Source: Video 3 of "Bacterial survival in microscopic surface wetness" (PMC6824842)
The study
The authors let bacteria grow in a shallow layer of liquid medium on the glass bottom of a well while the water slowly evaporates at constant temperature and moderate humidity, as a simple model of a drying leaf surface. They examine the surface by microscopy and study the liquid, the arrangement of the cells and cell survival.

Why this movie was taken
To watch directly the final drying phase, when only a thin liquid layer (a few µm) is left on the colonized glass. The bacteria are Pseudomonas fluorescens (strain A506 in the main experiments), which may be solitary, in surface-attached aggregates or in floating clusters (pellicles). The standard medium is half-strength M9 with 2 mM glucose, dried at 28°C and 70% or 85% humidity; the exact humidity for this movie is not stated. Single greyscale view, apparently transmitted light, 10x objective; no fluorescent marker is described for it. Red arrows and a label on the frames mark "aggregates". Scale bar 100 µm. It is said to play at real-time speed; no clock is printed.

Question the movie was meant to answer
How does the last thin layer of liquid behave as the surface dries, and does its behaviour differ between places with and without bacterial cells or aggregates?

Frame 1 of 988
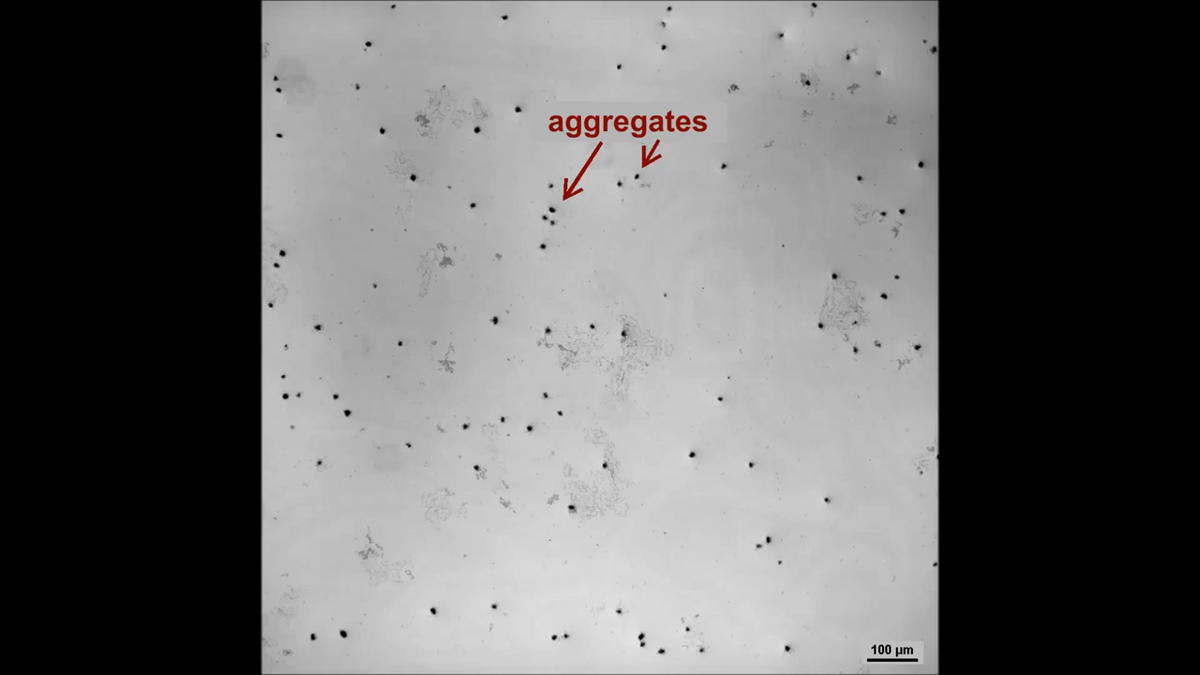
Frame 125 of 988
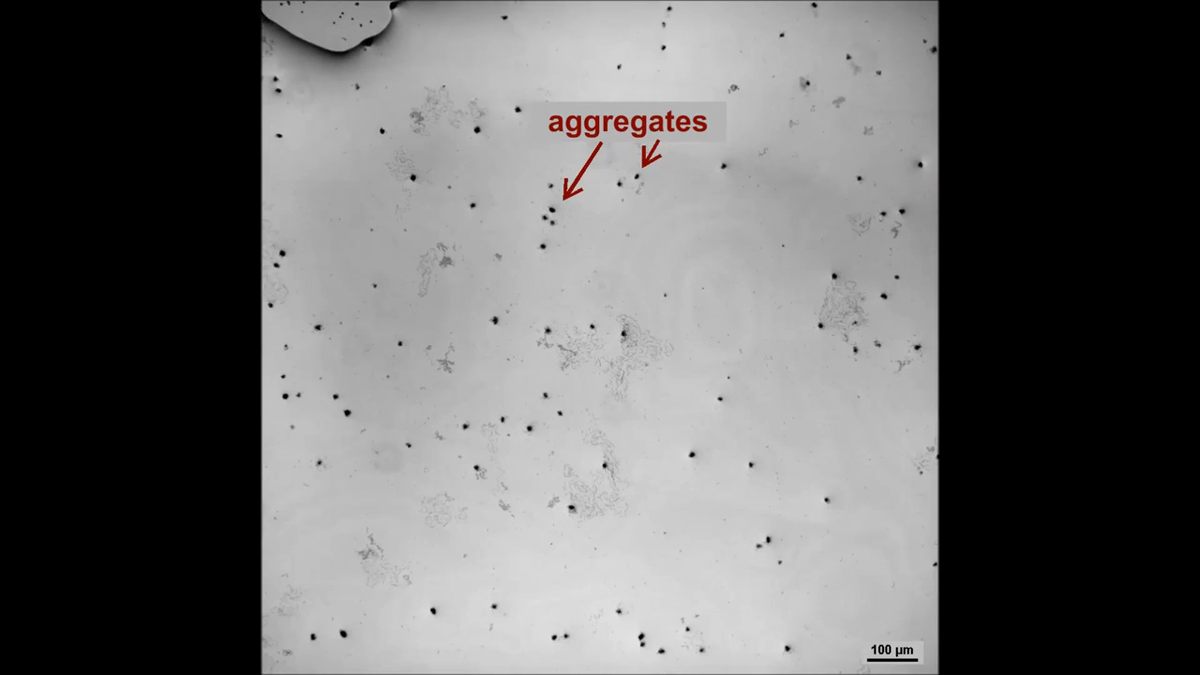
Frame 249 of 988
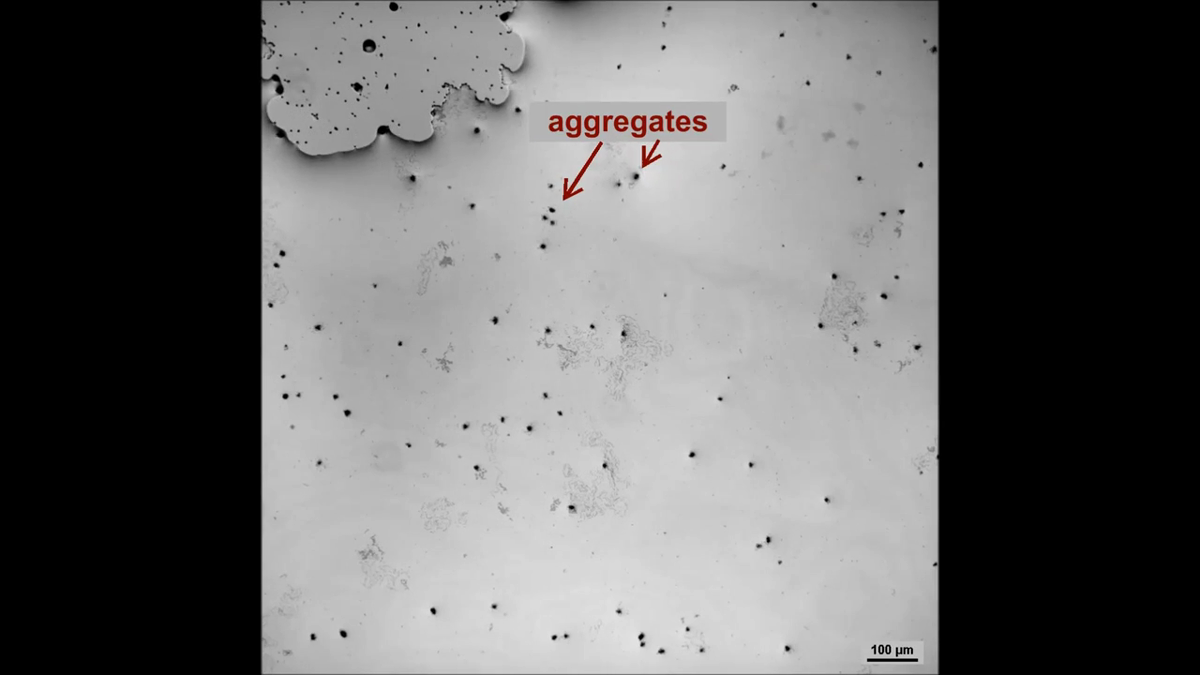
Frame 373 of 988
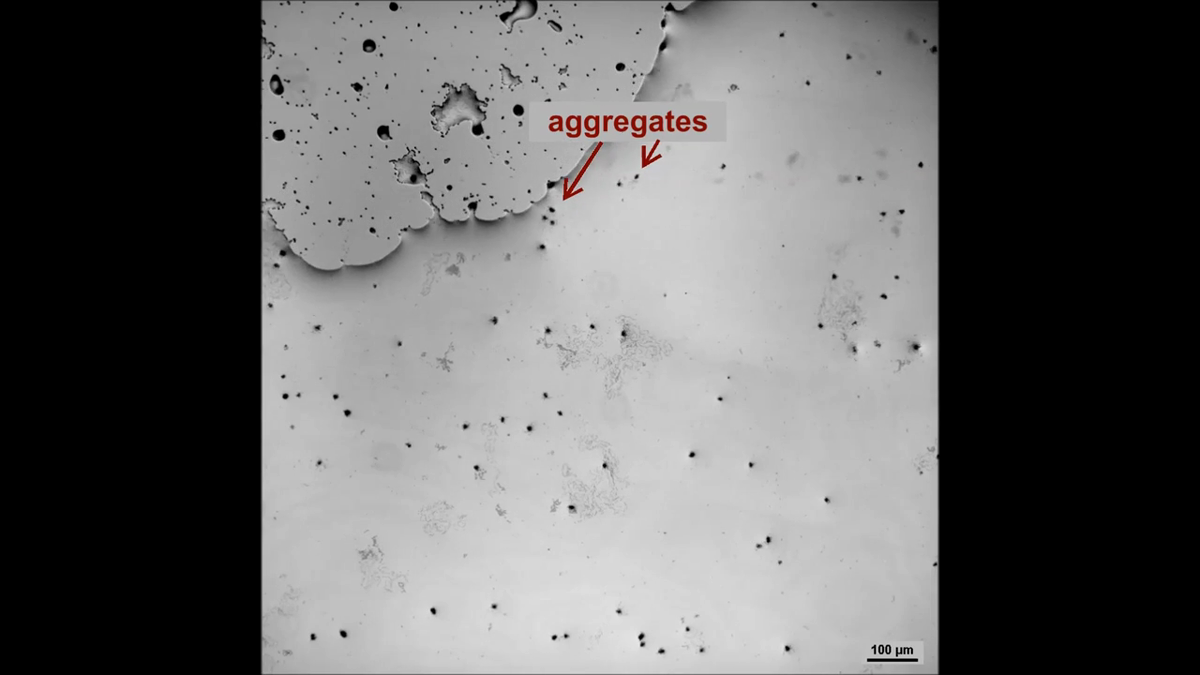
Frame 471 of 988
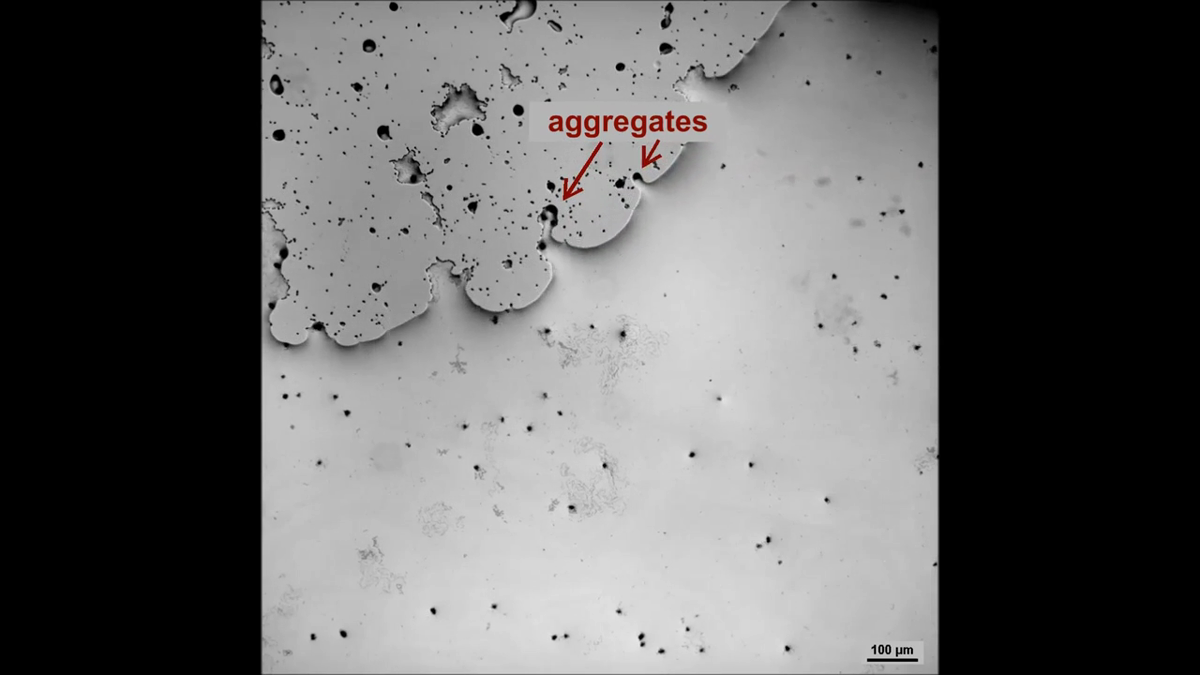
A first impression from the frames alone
Aggregate flares follow each other in order, as if a film-thickness wave runs ahead of the drying front. The notes treat the flares as scattered changes. Seen together, they form a sequence. A top aggregate darkens and flares at about frames 85-113, two bodies below it at 170, the next pair at 198-226, the corner bodies of the angular patch at 310, and the lowest right bodies at 367-373. By eye from the contact sheets, that is roughly 500 µm in about 270 frames at a fairly steady pace. A faint diagonal shading band moves the same way, about 100 µm ahead of the flares. Each aggregate then returns to its earlier look. I infer a travelling trough or step in film thickness, perhaps linked to the rim of a dry area beyond the field. Each aggregate would briefly poke through the thinnest film and then be covered again. If so, cells pass through a short thin-film pulse before the visible edge arrives.

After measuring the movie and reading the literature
A travelling liquid wave passes bacterial clumps before drying
Before the visible drying edge arrives, bacterial clumps flare dark and suddenly look calm again one after another along a line that crosses the whole view, probably because a moving change in liquid depth, more likely a rise than a dip, covers them.

The test that would settle this, film thickness with and without cells, cannot be run on these movies, and one substitute came out against my reading. If liquid rises behind the wave, floating lacy patches should blur. Across Video 3 only 7 of 35 patches did, and 15 of 60 attached bodies also lost contrast. Restricting afterwards to clear patches far from the front gives 5 of 6 at one delay but not reliably at others. The thickening reading is therefore likely, not shown.

What is seen is strong. Ahead of the visible drying edge, bacterial aggregates flare dark and abruptly look calm. In 37 strict events out of 112 bodies tested, the end time follows position along one line crossing the whole field: R2 0.98 against at most 0.39 in shuffled data, about 1.56 µm per frame. Cell-free spots give such an event in 16 of 600 tries. The faint shading band is a sharp line moving at the same speed, about 108 µm ahead of the flare ends. The drying edge follows at a similar speed, 128 to 453 frames after the flares. The reader's order, distance and lead are right, and the event covers more of the field than stated.

The surface round an aggregate changes shape instead of merely deepening: in 25 of 30 strict events the light-dark halo before the wave is opposite to that in the flare. Each flare builds over tens of frames and ends within about two. This speaks against a single meniscus poking through a trough and being re-covered. Video 2 adds one labelled pellicle that blurs while attached aggregates do not, and one aggregate whose black top spot vanishes between frames 277 and 280. In Video 1, three of three labelled bodies go calm before the front comes.

I favour a step up in liquid depth, perhaps the toe of a rim gathered by the receding edge, closing over resistant aggregate tops (about 60%). A trough (about 20%) and a curvature change without net thickening (about 17%) remain. The optical sign of the flare is only partly calibrated. The cause, rim or solute-driven flow, is untested.

The source passages and figures opened describe only the front and pinning; Fig. 2E appears to start after the flares. A dewetting rim is known physics (PMC5040479). Its apparent passage over bacterial aggregates before droplets form was not found in seven searches. Any effect on survival is untested, and beads may well behave the same.

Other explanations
TROUGH, the reader's main picture (tops poke through a brief thinnest film, then are covered): about 20%. For: a faint darker line (-1.2 grey levels) just ahead of the toe; the whole-field patch test shows no general blurring. Against: polarity reversal 25 of 30; flares end about 108 µm behind the toe, not at the dark line; Video 2 pellicle stays blurred to frame 391.

OTHER surface change without net thickening (slope or curvature front passing, trapped air pocket bursting on a top): about 17%. For: explains polarity reversal and the one-step end without needing patch blur. Against: Video 2 pellicle blur.

SOLUTE OR SURFACTANT (Marangoni) flow as driver: not excluded; it competes with the rim only as the cause of a step, untested.

FOCUS, LAMP, COMPRESSION, SPLICE: under 3%. Ordered local events, flat central brightness to frame 440, recurrence at 20x and 40x. Against this dismissal: 15 of 60 attached bodies lose some edge contrast, though the median is 0.90.

CELL RESPONSE: under 1% (inference): order follows position and ends are single-step.

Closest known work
Nearest opened: PMC5040479 (opened in part): a dewetting film forms a rim near its receding contact line, moving at constant speed. Same: a rim and a receding line. Differs: no evaporation, salt, particles or cells; film about 50 µm. What is left as new: the ordered, abrupt flare-and-calm of bacterial aggregates ahead of the front, if the rim reading is right.
PMC6824842 (opened in part): same movie, pinning at the front only.
PMC8076497 (opened in part): review by two of the authors; pinning, no rim or submergence in passages returned.
PMC9723546 (opened in part): search terms matched only references.
PMC6125481, PMC6510987, PMC4455131 (not opened; abstracts): rims or droplet patterns in dewetting films, no cells.
Seven searches (26-28, 33-36) found no paper on this. Particles in thin wetting films acting as lenses is a lead from memory that a check did not find.

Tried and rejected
Whole-field patch blur as proof of rising liquid: failed, 7 of 35. The first four hand-picked patches (2 clearly blurred) were therefore not representative. Post-hoc textured patches: 3/7, 5/6, 4/6 at +150, +250, +300. 'Attached bodies stay sharp' rested on 17 hand-selected bodies; over 60 bodies the median is 0.90 with 15 below 0.8, so it is weakened. Front-edge calibration of slope shading: R2 0.27-0.45, wrong for the vertical part. Residual drops: 5 of 7 agree, irregular shapes. Polarity reversal not seen in Video 1, which starts mid-event. Loose detector: 65/600 null hits. Patch tracking failed with an error; drift is by eye only. Delay versus size weak (rho 0.33, p 0.015).

